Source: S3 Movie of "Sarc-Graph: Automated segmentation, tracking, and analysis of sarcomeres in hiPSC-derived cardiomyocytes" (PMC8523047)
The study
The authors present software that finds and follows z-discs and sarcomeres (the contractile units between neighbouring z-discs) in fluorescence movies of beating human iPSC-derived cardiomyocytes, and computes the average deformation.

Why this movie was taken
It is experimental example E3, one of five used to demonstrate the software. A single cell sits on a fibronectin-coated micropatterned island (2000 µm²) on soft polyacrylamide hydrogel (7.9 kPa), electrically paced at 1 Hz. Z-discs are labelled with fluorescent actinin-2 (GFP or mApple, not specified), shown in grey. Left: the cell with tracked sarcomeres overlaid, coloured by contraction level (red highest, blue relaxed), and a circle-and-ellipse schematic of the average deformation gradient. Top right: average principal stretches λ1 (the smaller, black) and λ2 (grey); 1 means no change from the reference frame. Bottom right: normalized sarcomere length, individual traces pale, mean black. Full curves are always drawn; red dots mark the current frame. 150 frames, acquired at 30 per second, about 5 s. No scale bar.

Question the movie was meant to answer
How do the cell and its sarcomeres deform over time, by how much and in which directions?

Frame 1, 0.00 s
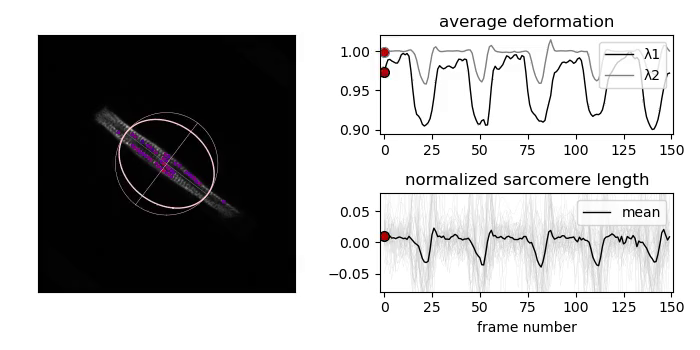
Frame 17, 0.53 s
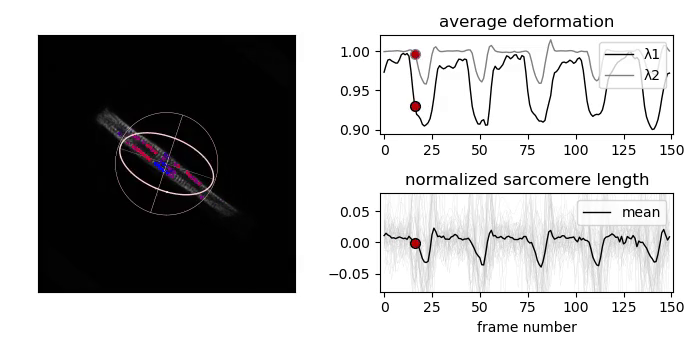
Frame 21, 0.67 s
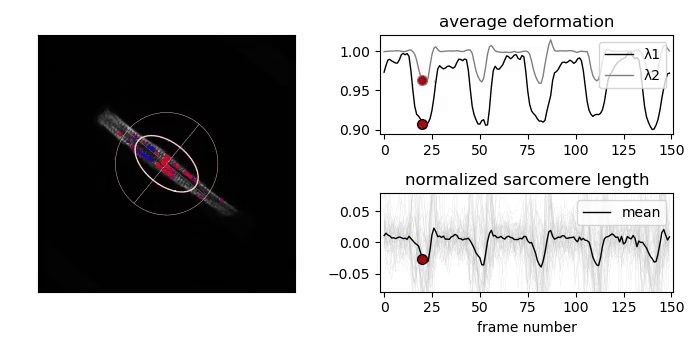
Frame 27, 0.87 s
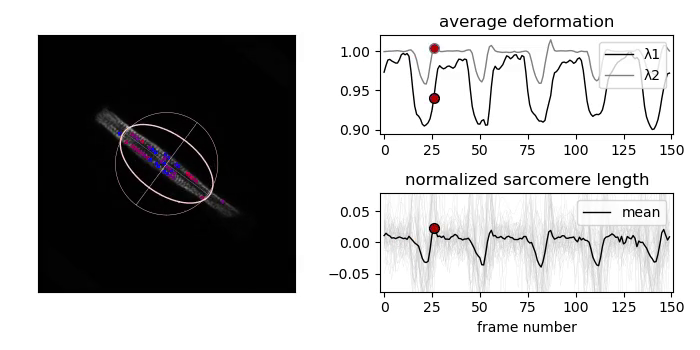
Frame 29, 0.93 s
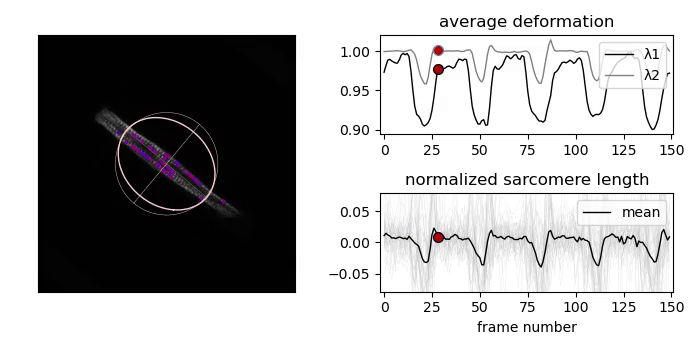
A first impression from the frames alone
Mid-cell sarcomeres switch on last but give way first, so neither a simple delay nor a simple weakness explains them. Seen: in all five beats the mid-cell cluster is lengthened at onset (0.53, 1.50, 2.50, 3.54, 4.50 s), the most contracted group near the peak (0.67-0.70, 1.70, 2.67, 3.67, 4.67 s), then lengthened again in relaxation (0.83, 1.83, 2.84, 3.87, 4.80 s) while the early group still shortens. Its contracted window is nested inside that of the flanks. Inference: a pure activation delay predicts late-on and late-off, and permanent weakness predicts no dominance at the peak. Late-on, early-off and strong at the peak would fit sarcomeres that need more calcium, or respond more steeply to it, but have higher maximal force, for example from locally different thin-filament phosphorylation, isoform mix or myofibril cross-section. A briefer local calcium transient would also fit. My notes leaned on delay alone, which this weakens.

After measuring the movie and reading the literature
Cell's middle and flank trade shortening each beat
In five of five beats of one paced heart-muscle cell the middle is stretched first, then shortens most while one flank gives back length, then is stretched again as that flank re-shortens; why the middle differs was not tested.

The cause is untested: this movie has no calcium, force or drug data, and it shows one cell. What follows separates motion from mechanism.

A heart-muscle cell shortens because sarcomeres in series pull together. If some pull harder than others, the weaker ones are stretched. The first reader proposed that in this paced hiPSC cardiomyocyte the mid-cell sarcomeres switch on last and give way first, yet dominate at the peak.

The overlay colours show this in five of five beats. Because the tracker could hop by one sarcomere, I tested the cell itself. Striations without overlay really move apart, together and apart again. The middle is stretched by 2.4-3.3%, shortens by 8.3-9.9%, then is stretched by 2.9-5.6%, with rest noise of 0.13% and r = -0.94 against colour. It starts about 83 ms after the upper-left flank and ends about 96 ms before it.

One part needs correcting. That flank is not short throughout: it shortens, gives back most of its length at the mid peak, and shortens again. The two dips persist in five of five beats with no shared landmark. They are not a mirror image of the middle: the overall correlation is then only -0.13. The outer marks approach once, by about 4%.

A two-element toy model needed the middle to be late, brief and strong; dropping any one gave 0 of 100. But if force yields on stretch, late and strong gave 15 of 100 and late alone 5 of 100. So a brief middle is not required, and delay alone is excluded only when force ignores velocity. Permanent weakness alone failed in every variant. The preferred cause, a higher calcium threshold with higher force, gave 2 of 120. Straightening of tilted fibrils could contribute to the lengthening.

The pattern occupies 29 of 59 sampled sites here, 1 of 34 in E1, 3 of 28 in E2, and 9% and 7% in E4 and E5. None of those is the same preparation.

Fig 8 plots a red middle with blue upper-left sarcomeres at frame 50 and some negative correlations, but the text read does not describe the sequence. PMC13574337, the nearest work, reports tug-of-war and 3-4 Hz oscillation in the same kind of cell on patterned gels, mostly stochastic at 5 and 9 kPa. What is left is a regional, beat-locked order in one cell. I judge it a real new case of a known kind. Simultaneous calcium and z-disc imaging at higher frame rate, with a sensitiser, would separate the causes.

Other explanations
Percentages are judgements.
1. Higher calcium need plus higher maximal force (first reader): peak dominance, late yielding and flank re-shortening, but the full signature in only 2/120; threshold only 0/120. ~12%.
2. Late, brief local calcium transient with a stronger middle: 34/120 and 28/100, but delay, brevity and strength were put in by hand, so not specific to calcium. ~23%.
3. Late start plus velocity-dependent yielding: 5/100 alone, 15/100 with strength; a 5% weaker middle with yielding but no delay 0/100. The flank's dips are ~8-10 frames apart (~3-4 Hz), near the 3-4 Hz oscillation in PMC13574337. Delay with a crude history term 3/120, history without delay 0/120. ~35%.
4. Geometry: straightening of tilted or wavy fibrils could give the +3 to +5% lengthening, not the -9% shortening. Brightness and contrast vary 10-20% in the two patches bounding the middle, and contrast in the far-left patch falls to ~0.3 of rest, partly because the drawn ellipse may alter the patch; out-of-plane motion is not excluded. ~15%.
5. Tracker or display artefact (up to 4 px per frame, Gaussian-process smoothing): rejected by grey striations, r = -0.94. ~3%.
6. Permanent weakness alone, or delay alone with no velocity or history dependence: not supported.

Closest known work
NEAREST: PMC13574337 (opened by passages). hiPSC-CMs on micropatterned polyacrylamide, 5-85 kPa: tug-of-war between sarcomeres, several shortening and lengthening phases per beat, 3-4 Hz oscillations cancelling at myofibril scale, popping mostly at end of contraction. LEFT AS NEW: a regional block (not single sarcomeres) repeating one sequence in 5/5 paced beats at 7.9 kPa, where that paper finds mostly stochastic heterogeneity (5 and 9 kPa). My comparable ratio is 0.24/0.69, ~0.35, i.e. mostly fixed (overlay pixels, 4 beats, smoothed, not strictly comparable). By the same measure E4 (0.29/0.73) and E5 (0.10/0.49) are also low, so a low ratio is not special to E3. That paper also reports a static-to-stochastic spectrum, so a fixed cell is within its range.
PMC7687892 (opened by passages): warmed neonatal rat cells; shortening of some half-sarcomeres offset by lengthening of others in simulation; ~7 Hz, heat-induced.
PMC13542557 (opened by passages): length redistribution among five neighbouring sarcomeres in warmed neonatal rat cells.
PMC12784218 (opened by passages): left/centre/right regional traces in muscle bundles with spatial heterogeneity; passages read do not report this sequence.
PMC6597731 (search abstract only): lengthening waves in myofibrils.

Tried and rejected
Overlay-dot registration locked on 0 or one sarcomere period (~2.6 px); replaced by grey striations. Far-right patches (E, E2) lost tracking. Bundle width was contaminated by the drawn ellipse in the upper-left site. Strict antiphase between flank and middle: rejected, r = -0.13 without a shared landmark. Necessity of an intrinsically brief middle: rejected once force may yield on stretch. Uniqueness of a low mutual/serial ratio to E3: rejected. Sarcomere hopping: rejected. Not possible here: calcium, force, higher frame rate, more cells of this type.

